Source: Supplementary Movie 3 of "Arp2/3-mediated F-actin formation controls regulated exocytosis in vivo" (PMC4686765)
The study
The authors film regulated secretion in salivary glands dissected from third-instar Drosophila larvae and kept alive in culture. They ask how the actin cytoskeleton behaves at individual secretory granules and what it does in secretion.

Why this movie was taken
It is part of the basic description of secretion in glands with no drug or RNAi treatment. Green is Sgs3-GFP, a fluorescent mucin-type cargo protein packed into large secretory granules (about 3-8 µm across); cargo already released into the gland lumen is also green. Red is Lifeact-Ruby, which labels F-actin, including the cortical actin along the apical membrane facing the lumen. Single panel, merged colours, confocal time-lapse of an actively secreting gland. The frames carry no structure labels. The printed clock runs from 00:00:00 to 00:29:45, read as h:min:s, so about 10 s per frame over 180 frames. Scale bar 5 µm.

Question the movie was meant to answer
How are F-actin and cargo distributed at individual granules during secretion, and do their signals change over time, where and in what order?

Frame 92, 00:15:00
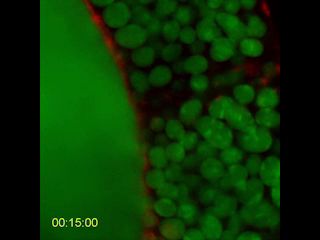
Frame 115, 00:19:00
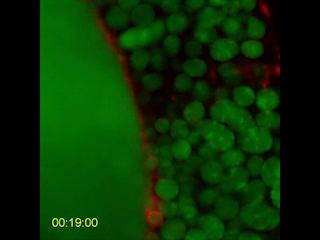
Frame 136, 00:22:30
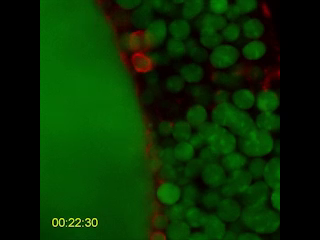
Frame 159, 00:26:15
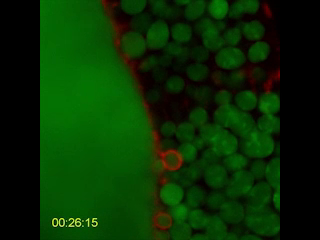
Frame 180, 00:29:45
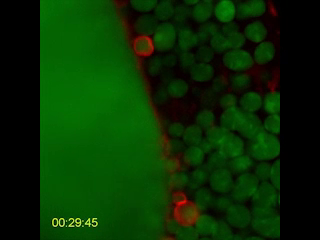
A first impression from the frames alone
A granule brightens in one step, stays round and uncoated for about eight minutes, then dims, widens slightly, gains actin and shrinks. Seen: Sgs3-GFP steps up by about 19:15. The granule stays bright, round and uncoated through 27:00 (frames 118-164), dims and widens slightly by 28:00, carries actin by 28:45 and is small at 29:45. Established: glue-granule GFP is quenched by acid, so a pH rise brightens it. Inference: pH equilibration and the step that licenses actin can be separated by minutes. The granule could have a flickering or narrow pore, a resealed pore (kiss-and-run), or have lost acidity before any fusion. This case separates two steps that run together in most granules here.

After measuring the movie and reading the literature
One granule lit up, then waited eight minutes
In a fly salivary gland, one secretory granule brightened suddenly, sat unswollen and without an actin coat for over eight minutes, and only then swelled slightly, gained actin and shrank, while six of eight others followed in the same film gained actin one to two minutes after brightening.

The test that would settle the cause, dye, lipid or pH at the first brightening, cannot be made on these films. What follows is one granule, with one partial parallel.

Glue granules usually brighten, round up, swell, gain actin and empty as one run. Among eight other brightenings followed in this movie, six gained red at the rim within 60-105 s, one of them on a track that jumped. Clear swelling was measured in only three of the eight, and two had no coat when my 75 s windows ended.

The granule at the lower apical border split this run. It is one object, tracked through every image. At 19:15 its cargo signal rose 29% in one image with no size change, while the lumen and six other granules changed by 5% or less. It stayed round and uncoated for over eight minutes, fading about as much as its surroundings. At 27:45 it dimmed 31% and its area grew 13% in one image; an actin arc followed in about 45 s and it shrank. The first reader's description holds, except that the interval is 15 s and the dimming is one sharp step.

In Movie 2, 1 of 17 events waited likewise: a granule at the apical membrane doubled in brightness, kept its outline for about 290 s, then jumped 46% in area and emptied. Eleven others swelled within 27 s; five never showed swelling by my fit. Sixteen of 17 had faded below their starting level at that spot by 160 s. The two waits are not identical: Movie 2's rise was slower, and its second step brightened where this one dimmed. Actin is not labelled there.

Step 2 resembles productive fusion, as its lag to actin fits the paper's 57 s. But the swelling is small and brief, and the dimming exceeds simple dilution. Step 1 is best read as a fusion that stayed narrow or resealed, since the authors take a cargo intensity change as fusion. Loss of acidity without apical fusion remains open. A coated neighbour touched the granule before step 2; emptying into it is unlikely because its cargo signal did not rise, but it could be a trigger.

The source passages and figures I saw do not describe such waits. The nearest known work, PMC10501449, reports 23% kiss-and-run in wild type, including repeated fusion with actin only after the last, recognising fusion by swelling. What remains new is a first step that brightened without measurable swelling, in one granule: a new case of a known kind.

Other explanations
1. Loss of acidity inside the cell without apical fusion. About 22%. For: no swelling, no actin, partial rise. Against: both waiting granules lie at the apical border. Not excluded.
2. Fusion at step 1 with another granule out of plane. About 10%. For: one-step cargo change. Against: area and outline unchanged at step 1. Depth unseen.
3. Focus or a different granule at step 1. About 4%. Against: continuous track, unchanged radius, sharp outline, unchanged neighbours.
4. For step 2 only: emptying into the coated neighbour, which brightened at about 25:45-26:00 and gained actin at 27:00-27:15, in contact. About 10%. For: timing, contact, actin first on the shared side, in-plane green lost faster than dilution predicts. Against: the neighbour's green keeps falling through the step (76, 70, 68), an actin line persists between them, and the source reports no compound fusion in untreated glands. The neighbour as a mechanical trigger is open.
5. Bleaching accounts for the slow fade in the wait, not for either step.
Percentages for rivals 1-3 and the main reading concern step 1; the remainder is left unassigned.

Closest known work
PMC10501449 (J Cell Biol 2023; opened, keyword passages only, videos not seen). Same: same gland, Glue-GFP and LifeAct-Ruby, granules that fuse, detach and fuse again, with actin and emptying after the last; 23 +/- 4% kiss-and-run in wild type; gaps such as 12:48 in a MIM mutant and 01:05 in Arp3 knockdown. Left as new: brightening without measurable swelling at the first step, in 1 granule here, and a similar wait in 1 of 17 events in Movie 2.
PMC4686765 (source; opened): order fusion, PIP2, actin, with lags of about 1 min.
PMC11588341 (exocyst; opened by keyword): glue granule maturation includes acidification; nothing on a bright wait in those passages.
PMC9813115 (Rab26; abstract only): glue granules acidify as they mature.
PMC4265738, PMC2882333 (lamellar bodies; abstracts only): pore dilation regulated after fusion.

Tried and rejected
Focus or gain change at step 1: not supported. Slow re-acidification during the wait: no evidence, the granule fades about as much as its surroundings; Movie 2's granule falls about 11% against 11% and 3% in two granule fields. Automatic step scan: many hits are moving or out-of-plane granules, so no event rate is claimed.
Movie 2 lag survey: of 17 events, 11 reached 25% growth within 27 s, 1 at 290 s, and 5 never did by this fit (includes overlaps and an edge granule). So brightening without measured swelling is not unique by itself; the long wait is. At the fixed event position, 16 of 17 were below their pre-step green by 160 s and only the waiting granule was still bright. Tracked loss times of 190 and 247 s for two unswollen events disagree with this and probably reflect tracker drift.
Rim red after step 2 is contaminated by the neighbour's coat, so the visible arc was used. Printed times in a check are off (imperfect duplicate filter); 290 s uses 3.33 s per file frame from the clock in a check.

